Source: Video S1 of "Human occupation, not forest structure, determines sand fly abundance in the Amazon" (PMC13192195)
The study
The authors trapped sand flies at 20 rural sites in Cruzeiro do Sul, Acre, Brazil, in July 2022 and July 2024. They asked how forest cover, forest edge and time since first deforestation relate to sand fly abundance and Leishmania infection.

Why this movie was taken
In 2022, females were killed with ethyl acetate and dissected in sterile saline, to examine the digestive tract for flagellates and the spermathecae for species identification. This movie shows one wild-caught female, Psathyromyia dendrophyla, from site 5. It is light microscopy at 400x; no stain or fluorescent marker is mentioned. The caption refers to the midgut and Malpighian tubules, but nothing is labelled in the frames seen. The dark tapered bar appears to be a pointer (not explained in the paper); "movavi" is a software watermark. There is one panel, and the view differs between the first and last frames. No scale bar, clock or frame interval is given; playback speed relative to real time is not stated.

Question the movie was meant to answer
Are any organisms present in the dissected female, and if so, what do they look like, where are they, and do they move?

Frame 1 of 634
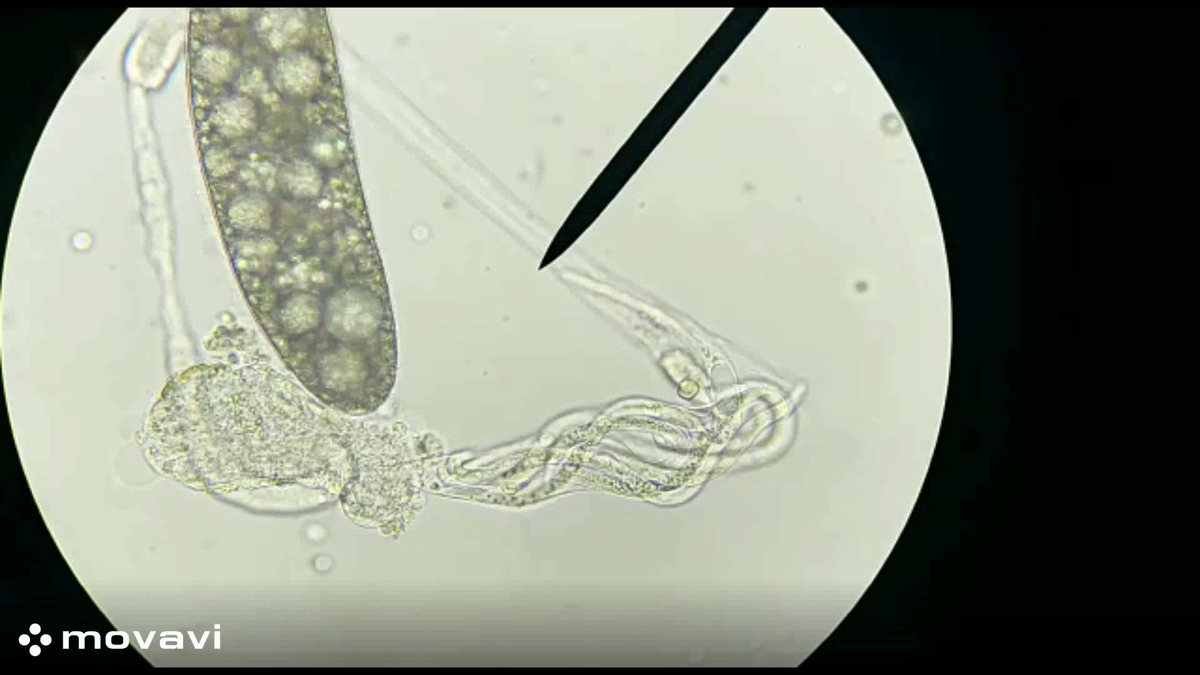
This is the opened abdomen of one female sand fly in saline, her organs seen by their natural refraction and granularity. In sand flies generally, a blood meal is digested in the midgut while the Malpighian tubules remove water and wastes into the hindgut, and the nutrients support egg yolk formation. The same gut can host *Leishmania* or other flagellates, and nematodes and gregarines also live in some sand flies.

The large, smooth-edged body packed with round globules is most likely a yolk-filled egg, which would mean she had already invested nutrients in reproduction. Granular, ragged masses near its end are probably torn host tissue, perhaps gut. Beside them lies a bundle of slender, looping tubes with granular contents and a tapered end; these could be coiled worms or host ducts or tubules, and their shape alone does not settle it. Small capsule-like ends on the thin strands might be spermathecae, which store sperm.

The pointer marks a pale, straight strand leading toward the bundle. No flagellate can be identified here, and one frame cannot show movement. The fly is dead, so the test is whether anything moves on its own: wriggling or flagellar beating would point to living organisms, although isolated gut muscle can keep contracting and saline can drift.

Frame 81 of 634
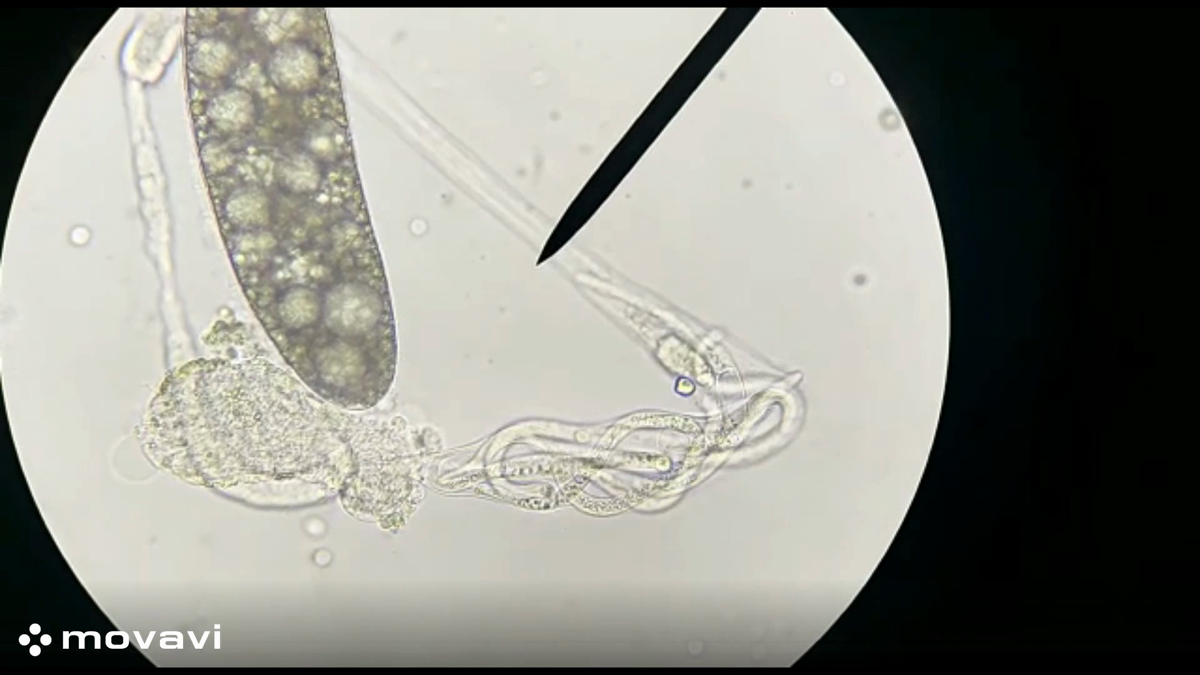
The slender tubes are bending and sliding past one another under their own power, so they are most likely living worms, probably nematodes, that outlived their host. Their interwoven coils steadily rearrange: a wide loop opens near the ragged tissue, and late in the interval a pale, blunt end pushes out beside the capsule-like structure. The egg and ragged tissue barely move, so saline drift or a shifted slide cannot explain this.

In nematodes generally, longitudinal muscles shorten one side of the body against pressurised internal fluid and a stiff cuticle, bending the body without thinning it. The smooth bends and fairly even width here fit that better than gut peristalsis, which squeezes a tube locally, and weaken the earlier duct or tubule reading. The bundle stays roughly in place, perhaps held by host tissue or a thin membrane, so the worms writhe without travelling. Their number and species remain unclear, and no flagellates can be made out.

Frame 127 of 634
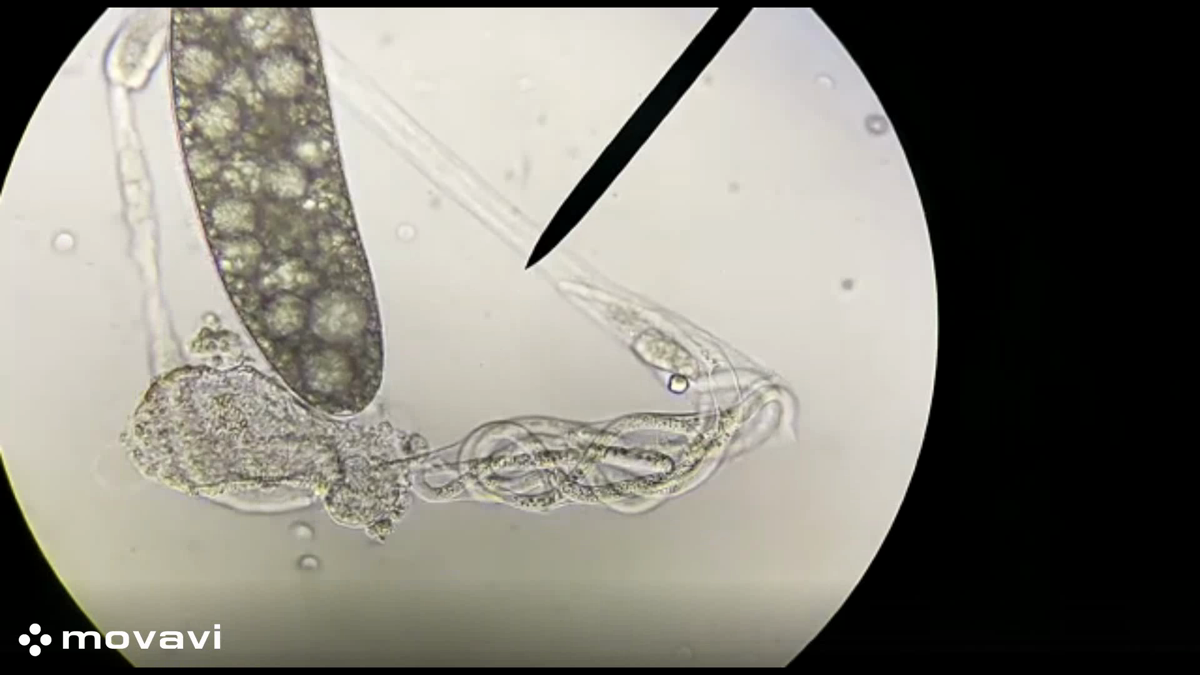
The worms keep writhing while the dissected host tissue stays passive, so the motion still comes from the bundle itself. The coils slide over one another: the broad loop nearest the ragged tissue first rounds out and then doubles into overlapping bends, while a new small loop pushes right up to that tissue. At the opposite end, the blunt end beside the capsule-like structure draws back out of sight, and a pale free end swings clear of the outer bend and hangs away from the bundle. Its smooth curve suggests muscle shortening along one side of the body, as expected of a nematode, although no head or tail features identify it.

Another tip points outward through most of the interval, with a fine straight outline drawn from the pale strand to its point, then sinks back at the end. A thin host wall stretched over a pushing worm would look like this, so the worms may be enclosed as well as entangled, which would explain why the bundle makes no net progress.

The ragged tissue, the clear bleb at its edge and the yolky egg keep their shapes, with no peristaltic wave that could be pulling the coils about. The granules in the worms could be stored food reserves or gut contents, but unstained views cannot tell. No flagellates are identifiable.

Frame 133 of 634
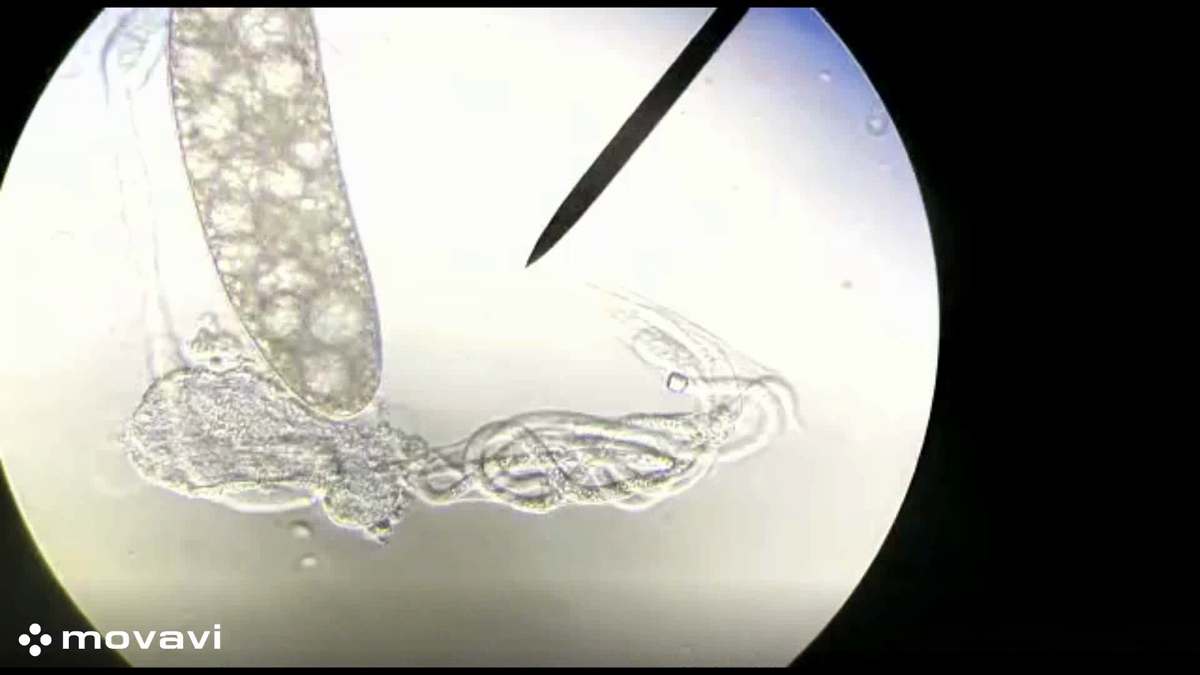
The worms make only a small rearrangement over this short interval: the loop nearest the ragged tissue rounds out and the strands beside it cross more openly, while the pale tip at the far end stays hooked over. The egg and torn tissue hold their positions, so this fits the same slow, muscle-driven writhing as before.

The large change in appearance comes from the lighting, so the paler egg and fading strands do not mean that yolk or tissue is being lost. While the light is low and more oblique, the pale strand under the pointer shows as one continuous, finely lined band that widens toward the capsule-like structure and reaches the outer bend of the bundle. It is probably thin, transparent host tissue, perhaps a duct or stretched gut, and could help tether the worms, although an actual attachment is not resolved. It shows no bending of its own, and no flagellates can be identified.

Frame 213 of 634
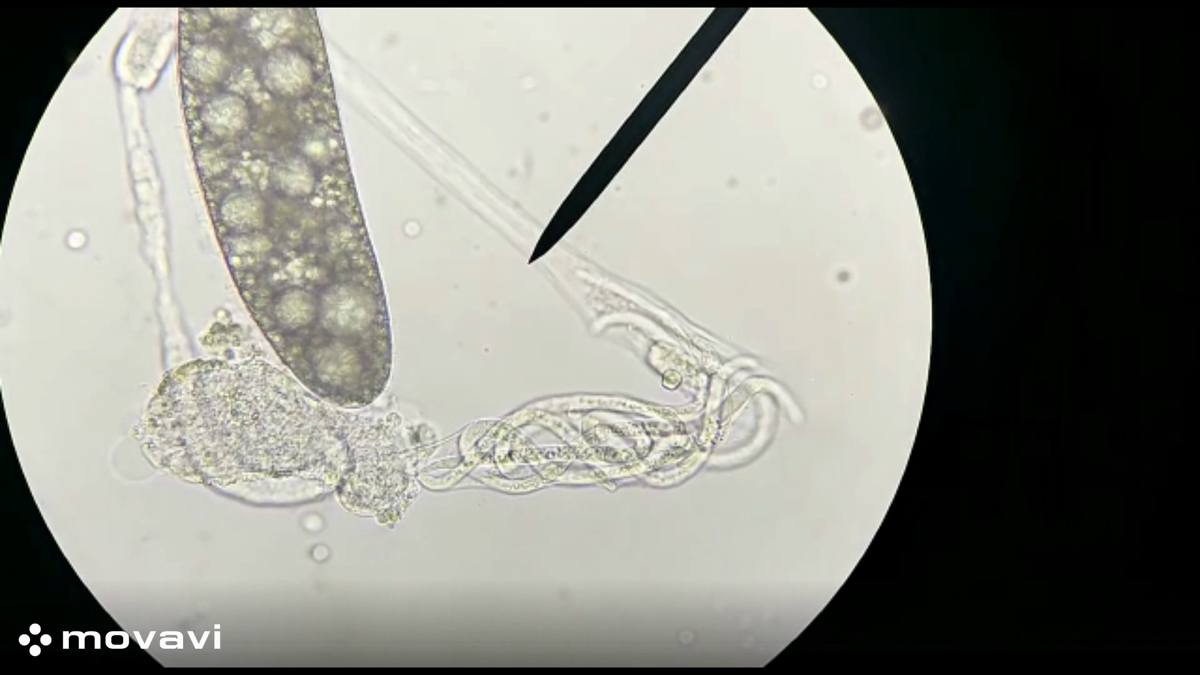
The worms are still alive and writhing, and one now extends beyond the main tangle along the pale strand. From about the middle of the interval, a smooth, curved length of tube arches out past the capsule-like structure and stays there, its tip against the strand's near edge. That edge is pushed out into a small corner, and its outline runs on from the tip along the strand. A worm lying inside a thin, yielding host wall would do this, so the strand is probably a hollow or membranous part of the fly that the worm has entered, although a worm pressed against its surface is not fully excluded.

Meanwhile, the bends at that end open into a rounder hanging loop, with one or two free ends trailing outward, and the coils nearer the torn tissue slide into a new set of crossings. The tubes keep an even width as they bend, which still fits nematode muscles working against internal pressure.

The rest of the strand stays straight and makes no movement of its own. The granular host mass and its clear marginal blebs hold their shape; such blebs could reflect damaged membranes after dissection. The egg is also unchanged, its yolk globules clearer only because the lighting recovered. No flagellates are identifiable.

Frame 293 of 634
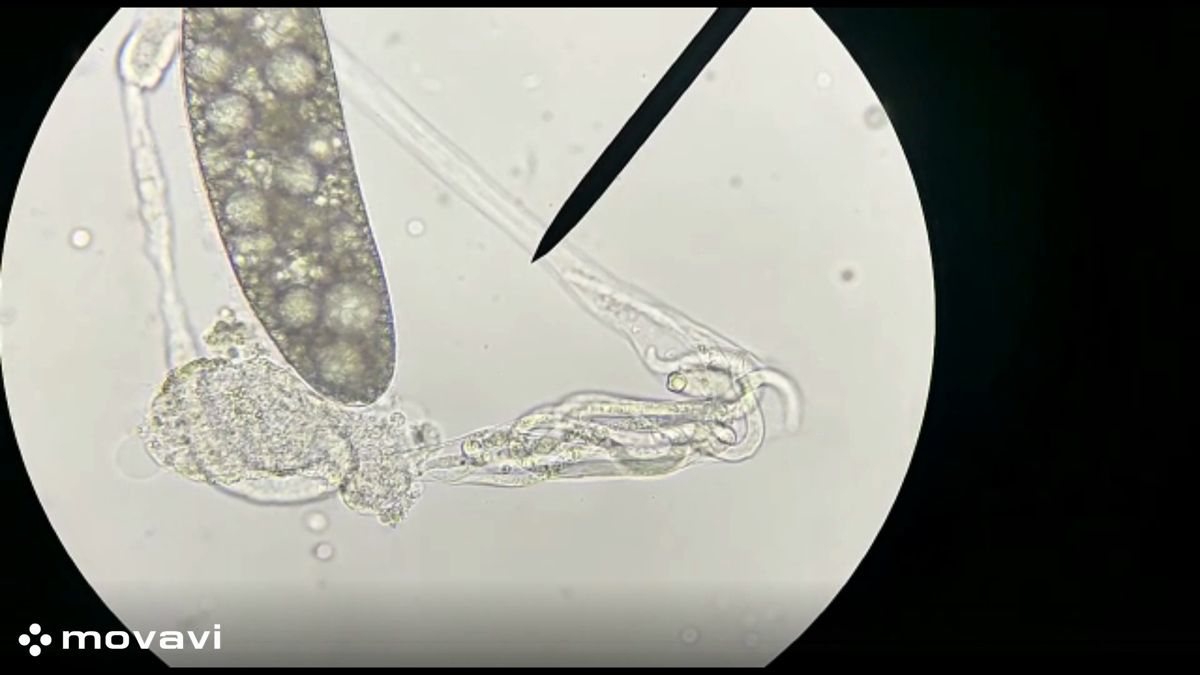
Worm ends now push against two sides of the pale strand and then draw back, which makes it more likely that thin host tissue encloses the worms. The worm already lying along the strand's near edge slides a little further up it. At the same time a second free end, from another worm or the opposite end of the same one, swings up from the bundle and presses into the strand's far edge, drawing that edge into a sharp corner with fine outlines running away on both sides. A flexible body pushing against a compliant wall would produce this tenting.

Both ends then withdraw: the far edge smooths out again, and the first worm backs down the strand until its tip curls up beside the capsule-like structure. The capsule slides and turns as the worm passes over it, coming to lie almost parallel with the bundle, so it is loosely held rather than fixed. That fits loose host cells in the same space at least as well as a spermatheca.

The main coils meanwhile shift away from the torn tissue and straighten into a narrower, more parallel bundle. A faint straight edge remains beside them, probably part of the same wall. Gut or Malpighian tubule could form it, but the frames do not identify which. The hooked tip at the outer bend persists, and the egg and torn tissue stay passive. No flagellates are identifiable.

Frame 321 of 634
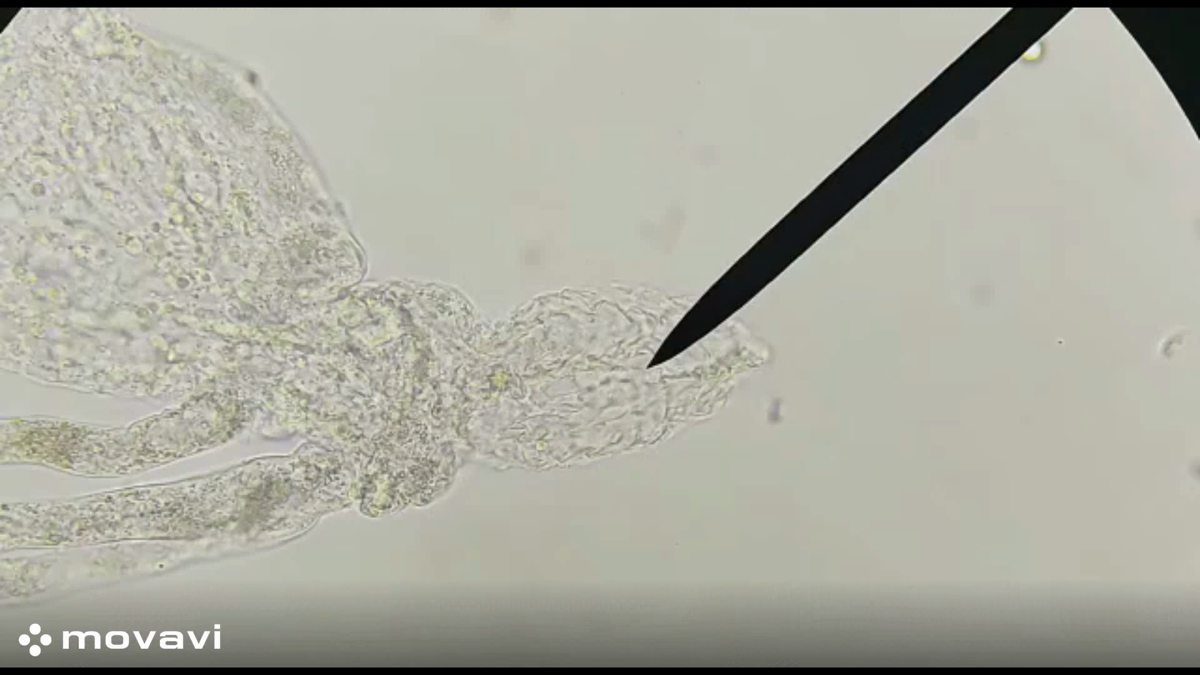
The recording now cuts to another part of the dissection, so the abrupt change is not a response of the fly or worms. Until the cut, the worms kept bending slowly, mostly at the outer end of the bundle, where the worm beside the capsule widened its curl and the strand's far edge was again pushed out into a blunt corner. This repeats the earlier sign of a thin wall around them.

The new view probably shows the junction of midgut and hindgut. A wide, thin-walled sac, likely the posterior midgut, narrows to a granular collar where at least two Malpighian tubules appear to join. Beyond the collar, the pointer marks a tapered lobe, probably hindgut. In living sand flies, the tubules pass fluid and wastes into the hindgut here, and some *Leishmania* (subgenus *Viannia*) colonise this region (PMC7046706).

The tubules' broad, granular walls differ from the smooth worms, further weakening the tubule reading of the bundle. Fine wavy lines fill the marked lobe; they could be crowded slender organisms, or folds of lining and muscle. This single view cannot show whether they move, so flagellates remain unconfirmed.

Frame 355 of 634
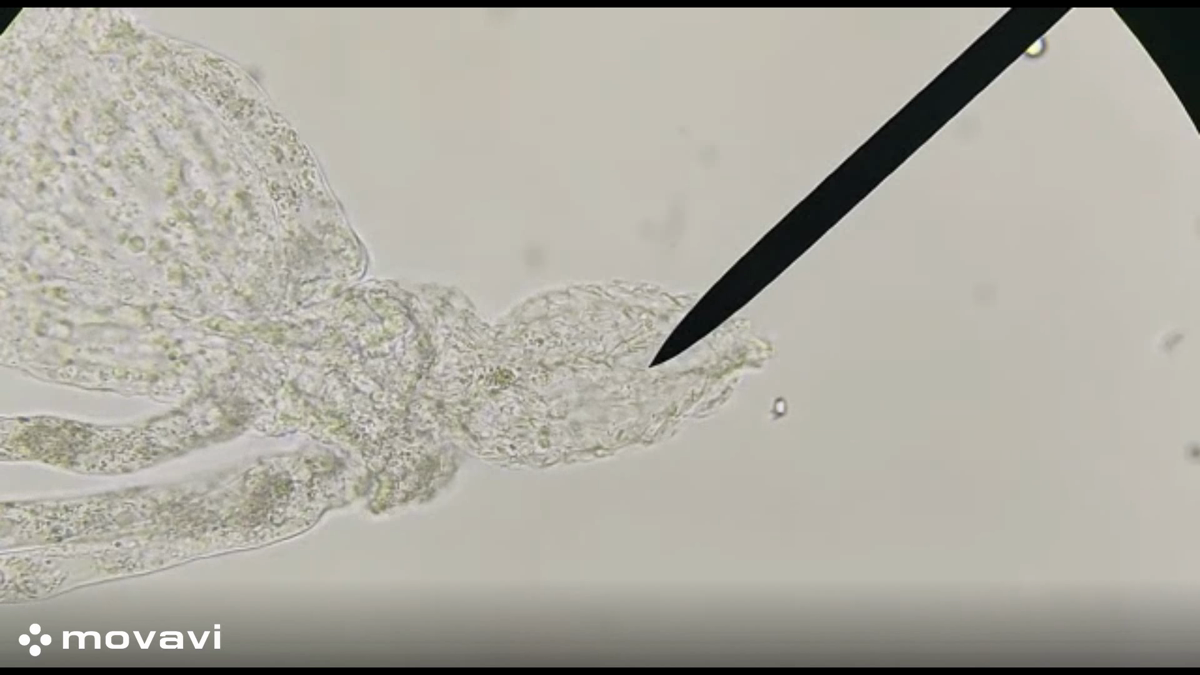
The gut and Malpighian tubules stay still over this interval, with no peristaltic squeeze in the midgut and no shortening of the marked lobe. Specks in the saline also hold their places, so there is little drift, and the late change in texture comes from refocusing.

The fine wavy lines in the lobe keep their arrangement until the focus shifts, which weakens the idea of a crowd of actively swimming organisms. The new focal plane shows a scalloped margin around a clearer centre, more like a folded hindgut wall with muscle bands. This does not exclude flagellates: in other sand flies, *Leishmania* of the subgenus *Viannia* attach to the hindgut lining by their flagella and can stay in place, and small beats could escape this resolution.

The sac now shows lengthwise streaks, probably wall folds or muscle fibres. No worm or flagellate is identifiable here.

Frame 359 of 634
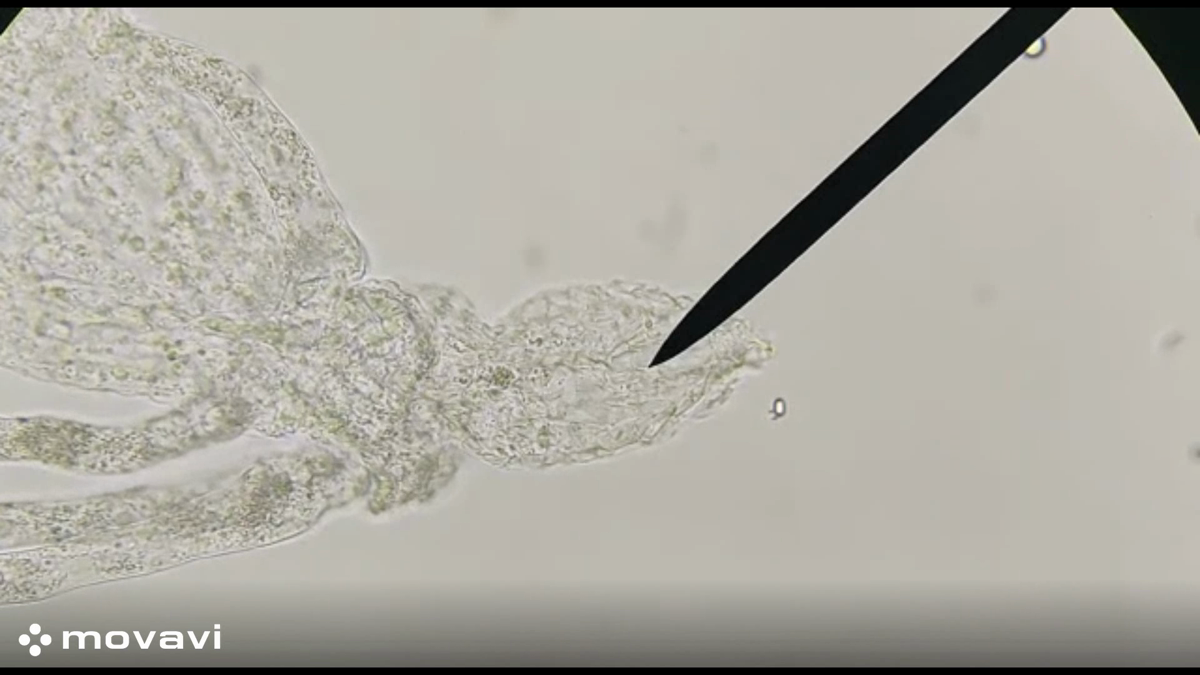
The gut and Malpighian tubules do nothing visible in this very short interval: the midgut sac, the collar where the tubules join and the marked lobe all keep their outlines, with no squeeze or shortening. The texture inside the lobe changes because the focus moves to another depth. Fine strands now run mostly along its length, with small granules between them, while the margin stays ragged and scalloped. Strands that follow the organ's long axis would suit folds of lining or muscle in a probable hindgut, but slender organisms lying along the wall could look similar.

With so few frames, the absence of movement adds little evidence against attached or slowly moving flagellates. The lobe's contents therefore remain unidentified, and the writhing worms in the earlier view are still the only organisms the movie has shown to be moving.

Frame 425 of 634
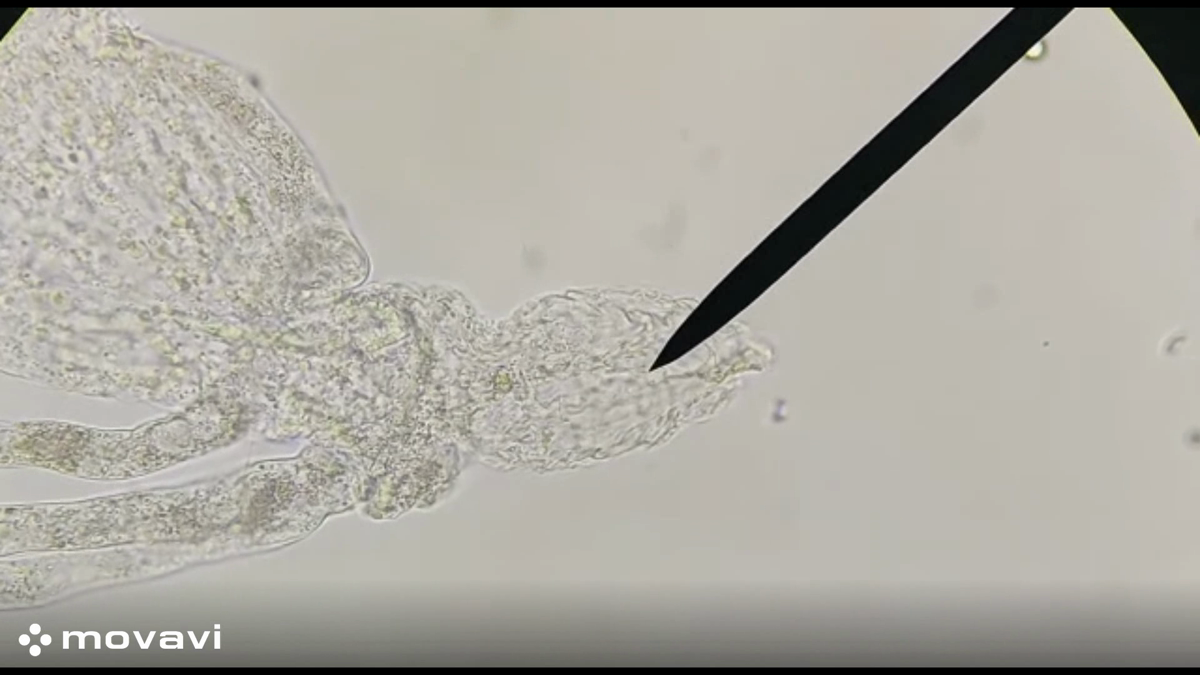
The gut and Malpighian tubules remain passive: the midgut sac, the granular collar and the tapered lobe keep their outlines, with no contraction passing along them. The main change comes early, when the focus moves to another depth, after which the tissue pattern stays broadly the same.

At this depth, short wavy lines again cover much of the lobe, especially along its margins. Their return with focus suggests a layer that stays in place at a particular depth, such as a pleated hindgut lining or muscle, rather than a freely swimming population. Slender organisms fixed to the wall could still look like this, and fine beating could be missed between frames.

Nothing visibly streams from the lobe's tapered tip into the saline, as motile flagellates often do when an infected gut is torn; whether this tip is open is unclear. The tubules stay densely granular, perhaps with stored excretory material, and show no swelling or collapse.

